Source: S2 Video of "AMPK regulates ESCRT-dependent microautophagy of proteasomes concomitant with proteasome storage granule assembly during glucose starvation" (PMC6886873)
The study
The authors ask how budding yeast (Saccharomyces cerevisiae) control the location and breakdown of their proteasomes when glucose runs low. It was already known that in carbon-starved yeast proteasomes leave the nucleus and collect in cytoplasmic, membraneless proteasome storage granules (PSGs).

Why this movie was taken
It is one of three matching movies, each with a different GFP-tagged proteasome subunit. Here it is Rpn5-GFP (green), a subunit of the lid of the regulatory particle. The cells are atg8Δ pep4Δ prb1Δ triple mutants, which lack macroautophagy and most or all proteolysis in the vacuole. They were kept in low glucose (0.025%) for about 1 day at 30°C. Confocal time-lapse; three panels of the same field: GFP (left), bright field (middle), merge (right). There is no separate vacuole marker. 40 images, 1.27 s scanning time each, 49.47 s in total, played at 4 frames per second; the file may contain repeated frames. No clock is printed. Scale bar 2 µm.

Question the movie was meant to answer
Where in the cell is the Rpn5-GFP signal, how is it placed relative to the vacuole, and does its position or shape change over the recording?

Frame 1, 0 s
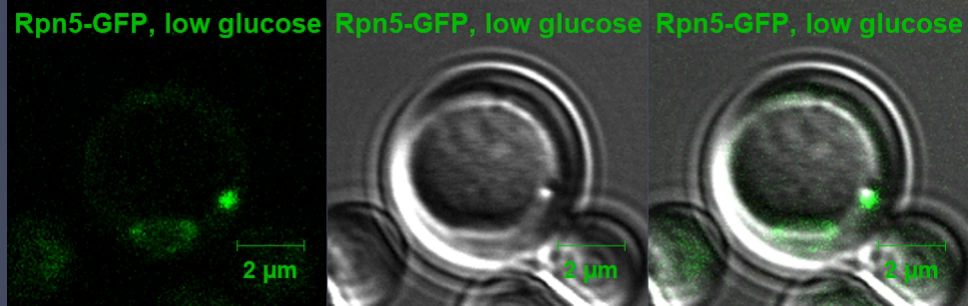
This starved yeast cell has divided its proteasomes between at least two places, with most of its volume taken up by one very large vacuole, identifiable in bright field only as the big smooth-edged compartment. Rpn5 belongs to the lid of the 19S regulatory particle, which helps the 20S core accept and deubiquitinate substrates. In growing yeast, proteasomes are mostly nuclear; when carbon runs out they leave and collect in PSGs, a store that clears within minutes of glucose return (PMC11920827) and is thought to protect them from autophagy (PMC11911490), although one paper making that case has been retracted (PMC9439675). Without Atg8, macroautophagy cannot deliver them to the vacuole, and without Pep4 and Prb1 anything that arrives by another route, such as microautophagy, should persist there.

After about a day in low glucose, Rpn5-GFP forms one compact, bright body at the vacuole's edge, beside a small refractile spot, probably a PSG in the thin cytoplasm. Just there the vacuole's bright-field edge breaks at a small dark notch reaching about 0.2 µm inward, as a shallow fold of the vacuole membrane would look, though a refractile body could cast such a shadow too. A weaker, flattened patch with brighter ends lies between vacuole and cell surface; it is probably the nucleus, squeezed aside and still holding some proteasomes, though no nuclear marker confirms this. The rest of the cytoplasm is faint, and the vacuole interior nearly empty of signal. One optical section cannot tell whether the bright body touches, indents or lies within the vacuole membrane; its motion may help.

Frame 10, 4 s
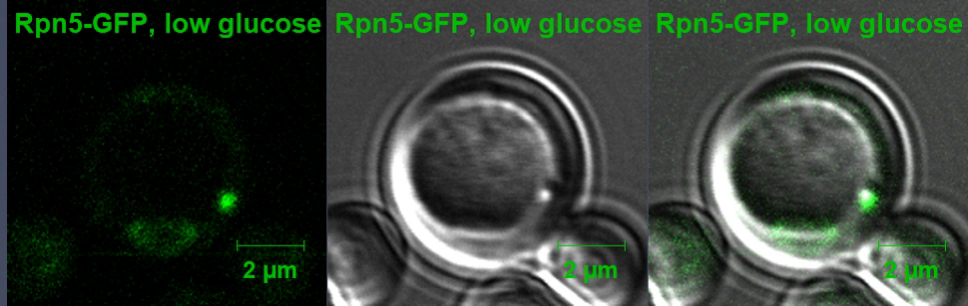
The proteasome granule is holding its place: over these four seconds the bright Rpn5-GFP body keeps its compact shape and stays at the same point on the vacuole edge, with the refractile spot still beside it. That weighs against a granule floating freely in the vacuole lumen, where a body of its size, about 0.4 µm across as imaged, should wander visibly in this time. The lumen's bright-field texture does shift from image to image, perhaps from mobile contents, yet the body does not follow. It is probably confined in the thin cytoplasm between vacuole and plasma membrane, or attached to one of them; these frames cannot say which.

The weaker patch also stays put. Its rim and ends are about twice as bright as its middle in each image, which would fit proteasomes near the envelope of a flattened nucleus; in other work, yeast entering quiescence first gather proteasomes at the nuclear envelope before exporting them (PMC11911490). No Rpn5 visibly moves between the two pools, as expected if storage and release take minutes or longer.

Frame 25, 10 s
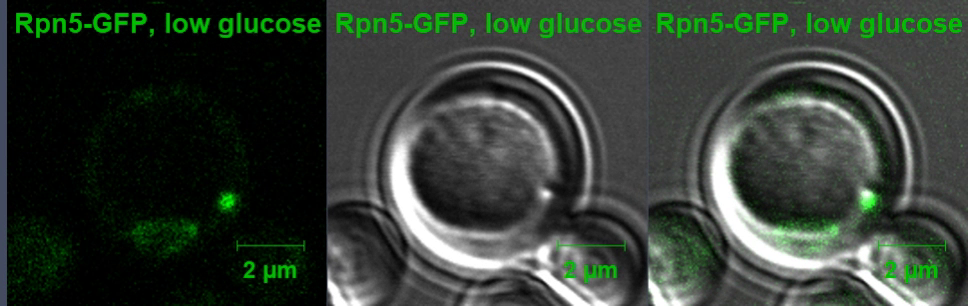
The proteasome granule remains parked: from 4 to 10 s, the Rpn5-GFP body does not measurably move, split or change shape, and the refractile spot keeps its place against its vacuole-facing side. That pairing could mean that the granule itself is dense enough to refract light, or that another body, such as a lipid droplet, lies next to it.

The faint Rpn5 signal in the thin shell of cytoplasm around the vacuole helps to place the granule, which sits on this ring, not clearly inward of it. This favours a cytoplasmic PSG pressed between vacuole and plasma membrane, though a shallow pocket in the vacuole membrane would look much the same. The ring is a better guide than the bright-field edge, which refraction can shift.

The probable nucleus keeps its flattened outline; its internal brightness only flickers. Neither pool visibly grows at the other's expense, so any exchange is slow or balanced.

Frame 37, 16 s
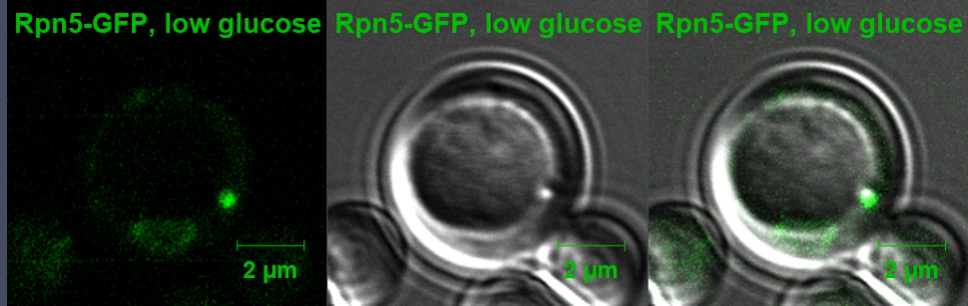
The granule is still held in place. Over these six seconds the Rpn5-GFP body shifts by less than about a tenth of a micrometre, while a free particle of its size in a watery vacuole lumen would be expected to wander by micrometres. The lumen's texture keeps changing beside it, so the vacuole's contents are probably fluid and the granule is not part of them. This supports confinement in the cytoplasm or tethering to a membrane, but cannot separate a PSG outside the vacuole from one held in a membrane pocket.

The bright end of the probable nucleus nearest the granule is steady until about 14 s and then, at 16 s, is about a quarter dimmer, while its other end changes little. The granule does not brighten in return, so a slight change in the nucleus's shape or focus is likelier than proteasomes leaving for the granule.

A neighbouring cell, only partly in view, shows diffuse Rpn5 and no bright granule in this plane. Its granule may lie out of focus, or the cells may differ in how far they have stored their proteasomes.

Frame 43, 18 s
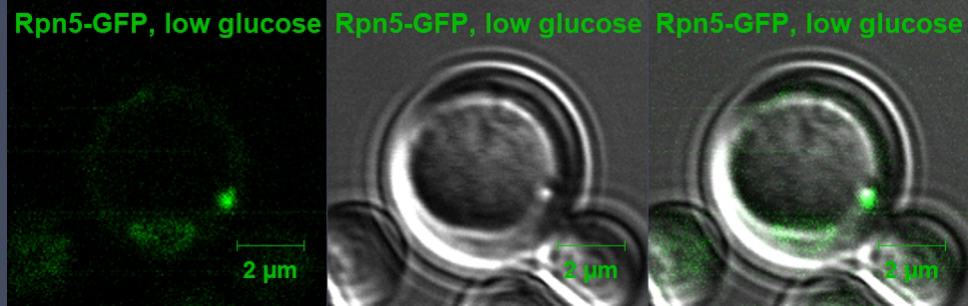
The proteasome granule stays anchored, with no visible rearrangement of Rpn5 over these two seconds. The bright body's outline varies slightly, from round to a little taller, but only within image-to-image noise, so it is not evidence of budding or dissolving. The vacuole's texture shifts again while the granule and its refractile neighbour stay put, supporting the earlier reading that the granule does not move with the lumen's contents.

The probable nucleus shows why the vacuole's border needs care. Its Rpn5 signal straddles the bright-field edge, whereas the faint cytoplasmic ring near the granule lies just outside it. The nucleus may press into the vacuole, or refraction and alignment may displace the apparent edge. A granule overlapping that edge therefore cannot be called internal or external. The end of the nucleus nearest the granule stays dimmer than it was before 16 s, without any matching gain in the granule.

Across the vacuole from the nucleus, one stretch of the ring is about twice as bright as the rest in every image so far. It is a real, slightly Rpn5-richer or thicker patch of cytoplasm, but far too diffuse to call a second granule.

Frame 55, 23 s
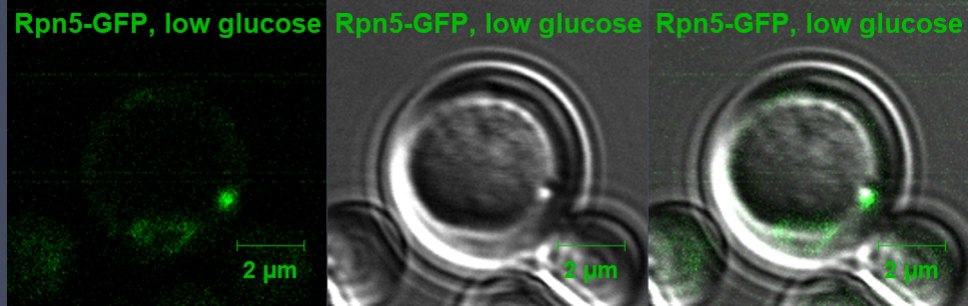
The starved cell keeps its proteasome arrangement unchanged, almost halfway through the recording. The Rpn5-GFP granule neither leaves its place at the vacuole's margin nor loses its compact form, while the vacuole's contents keep shifting texture from one image to the next. Some of that texture is streaked along the scan lines, as expected if material moves during a scan. The granule therefore still behaves as something held, not as lumenal cargo, although a membrane pocket remains possible.

The probable nucleus now looks hollow and almost triangular. Its outline varies with noise, but the hollow itself is lasting: in every image so far its rim and ends are brighter than its middle. So proteasomes are not moving to the envelope now; some of those left in the nucleus were probably already near it, or are kept out of part of its interior, such as the nucleolus.

The Rpn5-richer stretch of ring across the vacuole from the nucleus recurs at the same place in successive images, still far too diffuse to call a PSG.

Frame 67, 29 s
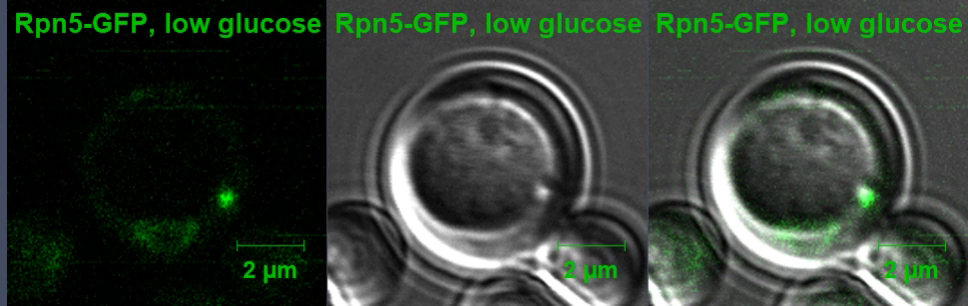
The proteasome granule remains anchored at the vacuole margin, with no net shift from 23 to 29 s. In the last two images the refractile spot becomes dimmer and softer, and the Rpn5-GFP body is about a fifth weaker and more ragged than at 26 s, its brightest moment here, which only returns it to its level at 23 s. The vacuole's edge looks equally sharp. Perhaps the two bodies rocked together slightly along the focal axis, as a loosely tethered pair might; the drop is too small and brief to suggest that the granule is dissolving.

Darker patches in the vacuole lumen form and vanish within a second or two beside the stationary granule, so the contents are still stirring.

The probable nucleus keeps its rim and ends about two and a half times as bright as its middle in each image, so its hollow look is a stable arrangement of the remaining Rpn5. The Rpn5-richer stretch of cytoplasm opposite it persists without condensing into a second granule.

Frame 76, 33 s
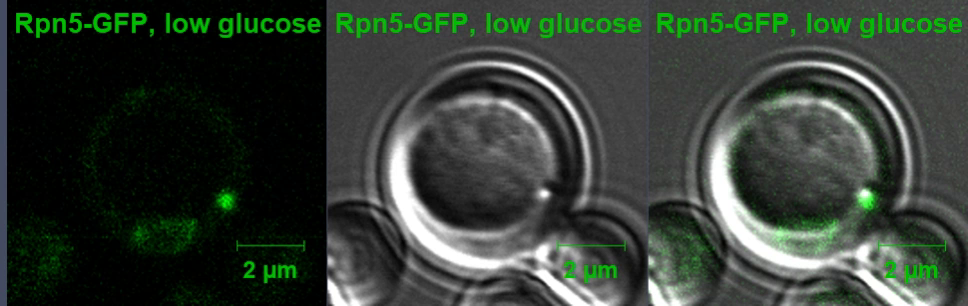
The granule keeps its compact form, which argues against the Rpn5-GFP body having begun to dissolve at 29 s. It is clearest at 31 s, and at 33 s it is no dimmer than at 29 s. Its refractile neighbour recovers more plainly: it sharpens, softens slightly at 31 s, then sharpens again. Both also seem to sit about 0.05 µm closer to the probable nucleus than at 29 s, while the vacuole's edge barely moves. That is near the limit of what can be measured, but a shared jiggle followed by holding would suit one optically dense granule, or two attached bodies, on a slightly slack tether or in a tight space. It does not distinguish a PSG in the cytoplasm from one in a membrane pocket.

The vacuole's contents keep rearranging beside them. The probable nucleus looks more filled at 30 s and more V-shaped by 33 s, but its rim stays brighter than its middle throughout, so its Rpn5 shows no lasting change.

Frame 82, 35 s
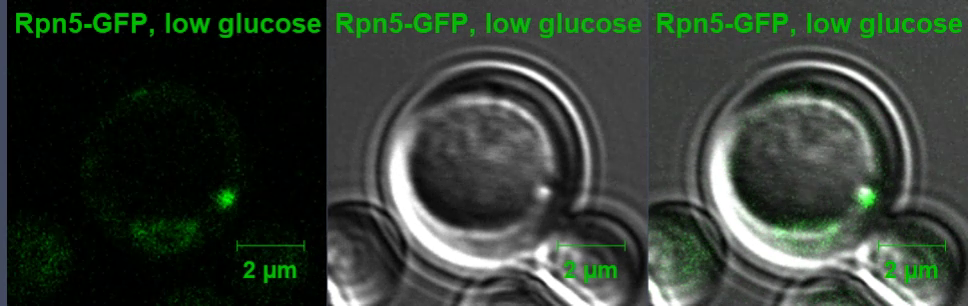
The proteasome granule is still held at the vacuole margin, and its small movements now look like jiggling about one spot rather than travel. From 33 to 35 s the Rpn5-GFP body and its refractile neighbour shift together, by less than about a tenth of a micrometre, away from the probable nucleus. This roughly undoes the equally small shift noted at 33 s. The refractile spot also softens slightly, less than it did at 29 s, while the granule looks slightly broader but stays bright. Repeated softening and recovery fits a slight wobble through the focal plane better than a granule coming apart, though noise contributes.

The vacuole's contents change texture between 33, 34 and 35 s without carrying the pair along, so tethering or tight confinement remains the likelier explanation. The probable nucleus looks fuller at 34 s and hollow again at 35 s, within its usual flicker, and no Rpn5 visibly passes between it and the granule.

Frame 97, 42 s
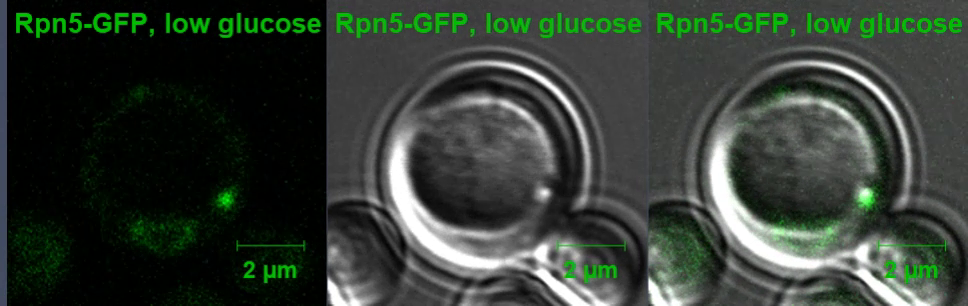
The proteasome granule is held steadily sideways but not in focus: from 35 to 42 s, the Rpn5-GFP body and its refractile neighbour stay within about 0.05 µm of the same spot, yet both dim twice. At 36 s the granule's peak falls by about a fifth, recovers by 38 s, then at 40 to 41 s falls lower still and has partly recovered by 42 s. The refractile spot, which does not depend on GFP, broadens and dims at the same two moments. Bleaching alone cannot recover, so the pair probably rocks along the focal axis, as a body tethered or confined with a little slack would. The granule looks slightly taller at 38 s but is rounded again by 39 s, so it is not budding or stretching.

The vacuole's contents keep churning, and at 36 s a small dent appears in its far edge, gone by 38 s. Material brushing past the membrane would explain this better than an invagination forming and resolving so fast. Beside the granule, the bright-field edge still breaks at the small dark notch. That suits a shallow fold of the vacuole membrane, but without a membrane marker a dense body pressed against the vacuole could look the same.

The probable nucleus shows only its usual flicker, with no sign of net Rpn5 exchange.

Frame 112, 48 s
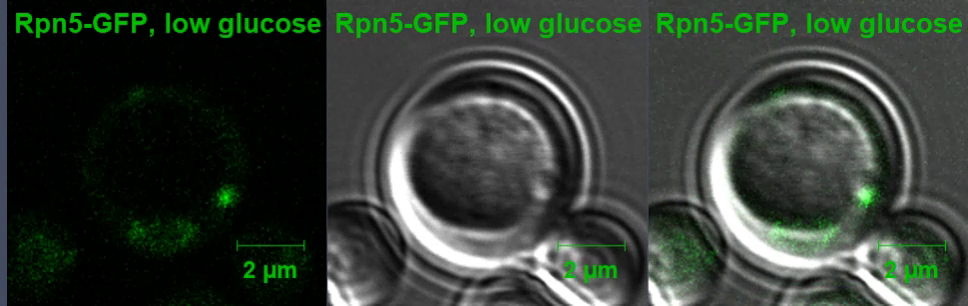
The proteasome granule ends the recording, now almost complete, close to where it began: held at the vacuole margin, compact and undivided. From 42 to 47 s the Rpn5-GFP body and its refractile neighbour hardly move. At 48 s the refractile spot softens and dims more than at any earlier time, and the granule looks ragged and about a fifth dimmer than a second before, so the wobble or drift along the focal axis seen at 36 and 41 s probably continues.

The vacuole offers a contrast at 46 s: a small bright fleck without Rpn5 signal appears in the lumen and is gone a second later, as expected of free material there. The thin line of signal crossing the lumen at 44 s is scan noise, not a strand of proteasomes.

The probable nucleus looks fuller at 48 s, within its usual flicker. Over 48 s, then, Rpn5 stays in the same two pools, though both have faded: the granule's peak by about a third, the nucleus by roughly 15%, and the neighbouring cell by about a tenth. Bleaching and loss of focus explain this better than a transfer, since no pool gains. Immobility argues against a granule free in the lumen, but distinguishing a cytoplasmic PSG from one in a membrane pocket would need a vacuole-membrane marker.

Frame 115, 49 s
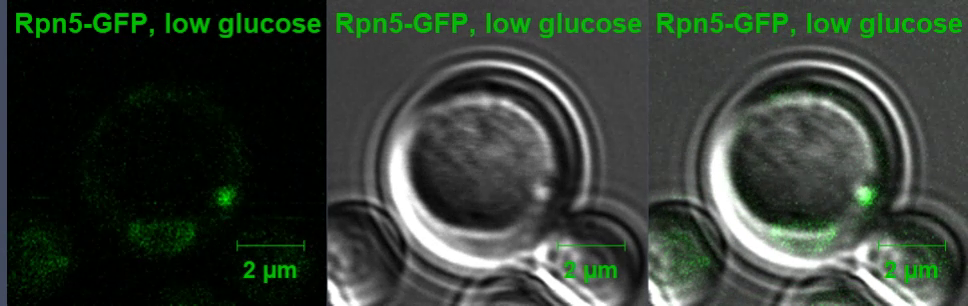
The proteasome granule is still anchored in the last image. Within a single scan after 48 s, its refractile neighbour sharpens a little but stays softer than at 47 s, and the Rpn5-GFP body, which has not moved sideways, is no brighter. A slow drift out of focus, added to wobble and some bleaching, is therefore likelier than a brief flicker. The granule shows no break-up or spread into the surrounding cytoplasm, so nothing here points to dissolution, although dimming alone could not exclude a small loss.

The vacuole's contents rearrange in the same step, their mottling replaced by oblique streaks, so the lumen is still mobile while the granule beside it is not. The probable nucleus keeps its flattened shape and its rim is again about twice as bright as its middle. The Rpn5-richer stretch of cytoplasm opposite it is fainter here, but one dim image does not show that it has dispersed.

Over 49 s this cell thus keeps its proteasomes in the same places, with no visible exchange between its pools. That is too short to exclude slow assembly, release or uptake into the vacuole, and whether the granule lies outside the vacuole or in a pocket of its membrane remains open.

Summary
This cell, starved for about a day, keeps its Rpn5-GFP in two main places around one very large vacuole. Other work shows that carbon-starved yeast move proteasomes out of the nucleus into PSGs, a reversible store (PMC11911490). Here a compact granule, probably a PSG, sits at the vacuole margin beside a refractile spot. A weaker, flattened patch, probably the nucleus, retains some Rpn5, with its rim and ends brighter than its middle in every image. The thin cytoplasm shows a faint ring with one lasting brighter stretch. From 0 to 49 s the granule neither splits nor travels: allowing for a slight drift of the whole cell, it shifts by about 0.05 µm. Its peak fades by about a third, most clearly after 35 s and in step with softening of the refractile spot, while the nucleus loses roughly 15% and a neighbouring cell about a tenth. This probably combines movement out of focus with bleaching. The end of the nucleus nearest the granule dims at 16 s and stays dimmer, without a gain in the granule. The vacuole's contents churn throughout without carrying the granule. The movie shows no exchange between pools.

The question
The movie answers this mostly. Rpn5-GFP is concentrated in one granule at the vacuole's edge, with weaker signal in the probable nucleus and cytoplasm. Its centre lies within about 0.1 µm of the midline of the cytoplasmic ring, and the frames at 0, 16, 29, 35 and 49 s show that place and compact shape holding, apart from brief changes in outline and the late fading. Because the lumen is mobile while the granule stays put, a granule floating freely inside the vacuole is unlikely. The vacuole's bright-field edge breaks at a small dark notch beside the granule, which suits a shallow inward fold of the membrane. In the companion recordings of a core and a base subunit, which the authors describe as granules at vacuole-membrane invaginations, the granule again sits at the vacuole margin beside a refractile spot, and in the core-subunit cell the margin visibly bends inward. An indentation is therefore plausible here too, but with one optical section and no membrane marker this movie alone does not show whether the granule lies beside the vacuole or in a membrane pocket.

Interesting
1. A refractile spot stays about 0.2 µm from the granule's centre, toward the vacuole. It could be an attached lipid droplet, another dense body, or an optical effect of the granule or membrane fold. A fixed misalignment between channels is unlikely, because the spot lies in a different direction from the granule in each of the three companion cells. The association is clear; its identity is not. A lipid dye and correlative electron microscopy would test this.

2. Some Rpn5 probably remains nuclear after a day, more at the rim than in the middle. In other work, proteasomes gather at the nuclear envelope before export (PMC11911490), so this may be a remnant awaiting export; exclusion from the nucleolus could also leave a dim middle. I am fairly confident of the pool and its rim, less of its identity. Nuclear-pore, nucleolar and core-subunit markers, with photobleaching of one pool, would test composition and exchange.

3. The lumen contains moving material but almost no Rpn5-GFP, although these cells should degrade little there. After four days in low glucose, cells lacking only Pep4 and Prb1 held proteasomes in both autophagic bodies and smaller vesicles inside the vacuole (PMC12096180). Without Atg8 the first route is closed; this cell may have taken up few proteasomes by the second, or they may be out of focus or dimmed by vacuolar acidity. Confidence is low to moderate. Z-stacks with a vacuole-membrane dye, a pH-tolerant tag and ESCRT mutants over hours would help.

